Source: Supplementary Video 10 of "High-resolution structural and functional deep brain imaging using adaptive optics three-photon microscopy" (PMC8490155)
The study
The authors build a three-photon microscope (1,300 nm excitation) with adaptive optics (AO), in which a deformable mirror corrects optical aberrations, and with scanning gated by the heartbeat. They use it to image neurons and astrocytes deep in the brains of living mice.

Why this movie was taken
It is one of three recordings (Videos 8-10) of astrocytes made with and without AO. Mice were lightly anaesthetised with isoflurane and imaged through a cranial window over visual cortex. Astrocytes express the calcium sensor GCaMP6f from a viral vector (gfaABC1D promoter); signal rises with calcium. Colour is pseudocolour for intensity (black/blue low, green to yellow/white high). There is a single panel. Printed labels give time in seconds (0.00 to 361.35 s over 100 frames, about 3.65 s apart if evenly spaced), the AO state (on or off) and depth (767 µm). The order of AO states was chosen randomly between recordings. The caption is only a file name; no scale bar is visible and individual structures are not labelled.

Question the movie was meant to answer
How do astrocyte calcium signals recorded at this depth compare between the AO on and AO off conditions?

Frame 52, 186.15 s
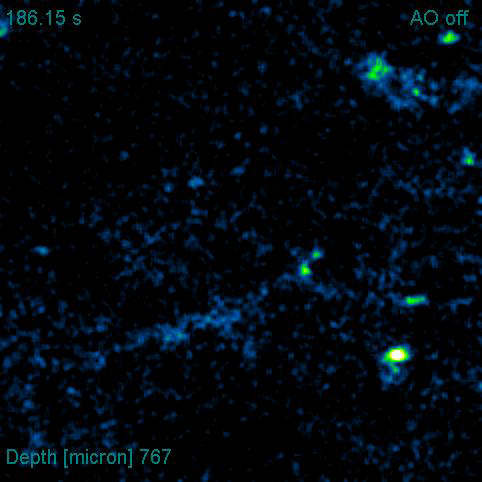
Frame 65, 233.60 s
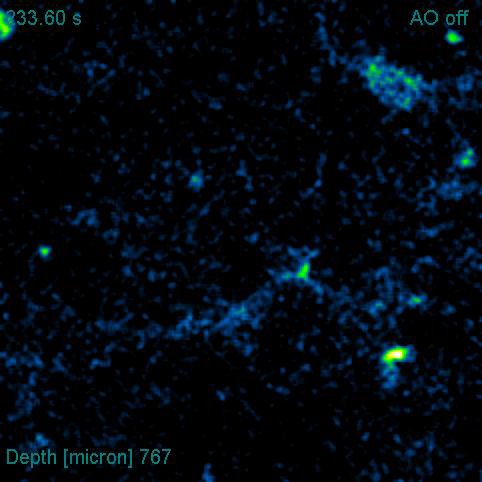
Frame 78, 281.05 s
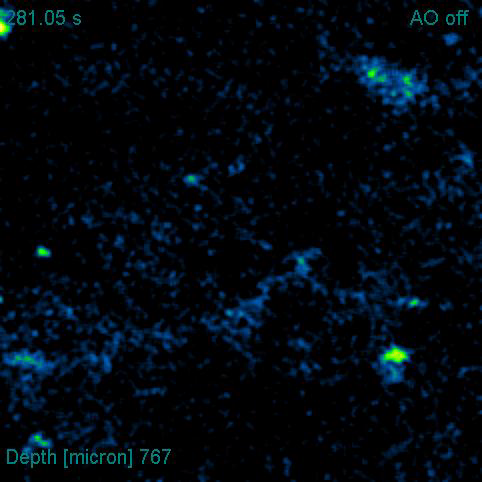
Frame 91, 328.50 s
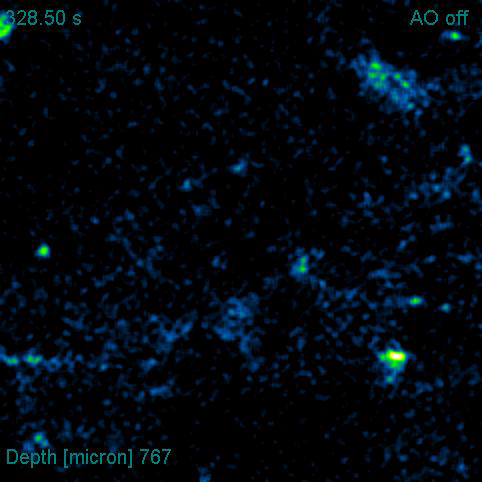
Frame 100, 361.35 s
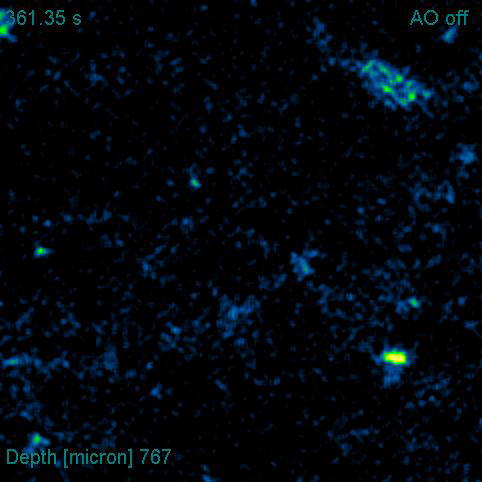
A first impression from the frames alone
The upper-right astrocyte may stay above its starting calcium level to the end of the movie. Seen: at 0-18 s, with correction on, the two bodies have roughly similar modest GCaMP6f signal. After correction goes off, the body below centre sinks nearly to background between its transients. The upper-right body stays clearly visible for 175 s, about as bright on display as its corrected starting level, and does not decay; it looks slightly fuller late (306-350 s) than at 193-204 s. Inference: optical loss shared by both cells would largely cancel in their ratio, so the higher ratio suggests that the roughly 80 s response did not return to rest at the switch but settled to a raised level for minutes. That would be a long state change in one cell beside a neighbour that keeps firing briefly. The notes left this cell's level uncertain and did not use the neighbour as a reference. Alternatives are unequal loss for a thick and a thin body, a changed sampling depth, or slow focal drift.

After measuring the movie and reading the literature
Cell's steady glow may be an optical effect
After the optical correction was switched off, one astrocyte body kept a steady glow while its neighbour faded, but different parts of the image lost very different amounts of light and probably shifted in depth, so this one recording cannot show whether the cell's calcium stayed raised.

The first reader saw that the upper-right astrocyte stays visible after correction is switched off, about as bright as at the start, while the astrocyte below centre fades. This is correct for the one cell and one switch in the movie. The upper-right body averages 35.1 at 0-18 s and 35.9 with correction off, steady for 175 s. The lower body falls from 27 to 17 between brief peaks. Their ratio goes from 0.9-1.0 at the start to 1.24 after the switch and 2.1 at the end.

The step to a lasting calcium rise is not established. The tests it needs cannot be run: no second colour, no measurement of sampling depth, no return of correction, and no other movie opened with an on-to-off switch.

What can be tested weakens the neighbour as a reference. Nine of nine chosen spots dim at the switch, but they keep anything from 0.38 to 0.68 of their signal, so loss does not cancel between two bodies. The ratio's growth after the switch comes from the lower body fading, not the upper one rising. The equality with the start is also an average: the left half of the upper body ends 1.5 times brighter and the right half 0.8 times, as a ring-shaped view becomes a filled oval. Later, some spots fade while others brighten, which suggests slow focal drift.

Evidence that the plane moved at the switch itself is weaker. Of 163 spots, three rise more than 1.5-fold, only one of them bright; many dim spots rise as much with correction on. The paper says its mirrors mix spherical correction with defocus but also compensates for this over the amplitudes usual in cortex. A shift of a few micrometres is plausible, not shown.

Several measurements go against my reading. The upper body's loss at the switch (0.35-0.37) was no smaller than that of the spots, so dividing by plausible losses gives a level above the start. The response was still about 2.7 times baseline when correction stopped, and no decay followed. The centre of the body, bright in the response, stays bright. The rim ratio did not change at the switch. I give the raised level about one chance in four.

If real, it would be of a known kind: calcium plateaus averaging 160 s occur in about half of cortical astrocytes in anaesthetised rats (PMC387267). The paper does not discuss this cell; its plotted traces come from another. The practical lesson is that levels on either side of a correction switch need a depth check and a calcium-insensitive reference before they are compared.

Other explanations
1. A truly raised calcium level for about 175 s (about 27%). For: switch made at about 2.7 times baseline; ordinary optical loss; no decay after it; off pattern matches the pre-switch pattern (r=0.95) better than the start (r=0.75). Against: blur and depth change would also give that match; one cell, one switch, no second colour; a flat line is not the continuation of a response that was falling, though decay fits range from tau 37 to 160 s.
2. The cell fell to rest at about the switch and the flat signal is resting fluorescence through a larger volume (a form of the best explanation). For: CV 0.057, no events for 175 s. Against: the first off frame is already at the plateau (31 after 85), needing a coincident fast fall in calcium or a favourable volume change.
3. The lower body's fall is real calcium decline rather than drift. Open; spots P1 and P2 nearby fall too (31 and 21% per 100 s), but P3 falls only 7%. Either way the ratio is not a clean reference.
4. Bleaching: does not fit the flat s1 or rising P4 and P5; the paper's bleaching test is in neurons at lower power, so it does not settle this.
5. Display scaling or saturation: both look-up tables agree; saturation limits peak values only.
6. Sideways movement: whole-field shift is 1 pixel or less.

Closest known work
PMC387267 (Hirase 2004, opened), nearest: spontaneous astrocyte calcium plateaus over 50 s in anaesthetised rat cortex, in 52% of cells per 10 min, mean 160 +/- 115 s. Same: a minutes-long raised level in single cells. Differs: rat, Fluo-4, superficial layers, no optical switch. Left as new if real: only the deep layer in mouse.
PMC8490155 (source, opened): same movie and mirror focus calibration; does not discuss this cell.
PMC7068654 (opened): resting astrocyte calcium varies and sets response size, measured by lifetime, which avoids the intensity problem.
PMC7778453 (opened): a deformable mirror deliberately shifts the plane in astrocyte work; mechanism only.
PMC2424136 and PMC7318612: seen in search, not opened.

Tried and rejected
Neighbour body as reference: it fades and fires. Spots as one common loss factor: 0.38-0.68 spread. Spot-brightening test for a depth shift: 3 of 163 at the switch against 29 of 163 with correction on, so it is weak and rests on one bright spot. Rim ratio as a drift measure: confounded by the response and not changed at the switch. My first draft used P6's fall from 114 to 76 as proof of drift before the switch; one spot, so only suggestive. Decay extrapolation: unconstrained. Pattern matching: confounded with blur. Video 8 soma centroid: uninformative. A check's switch frame for Video 9 was wrong; redone in a check.

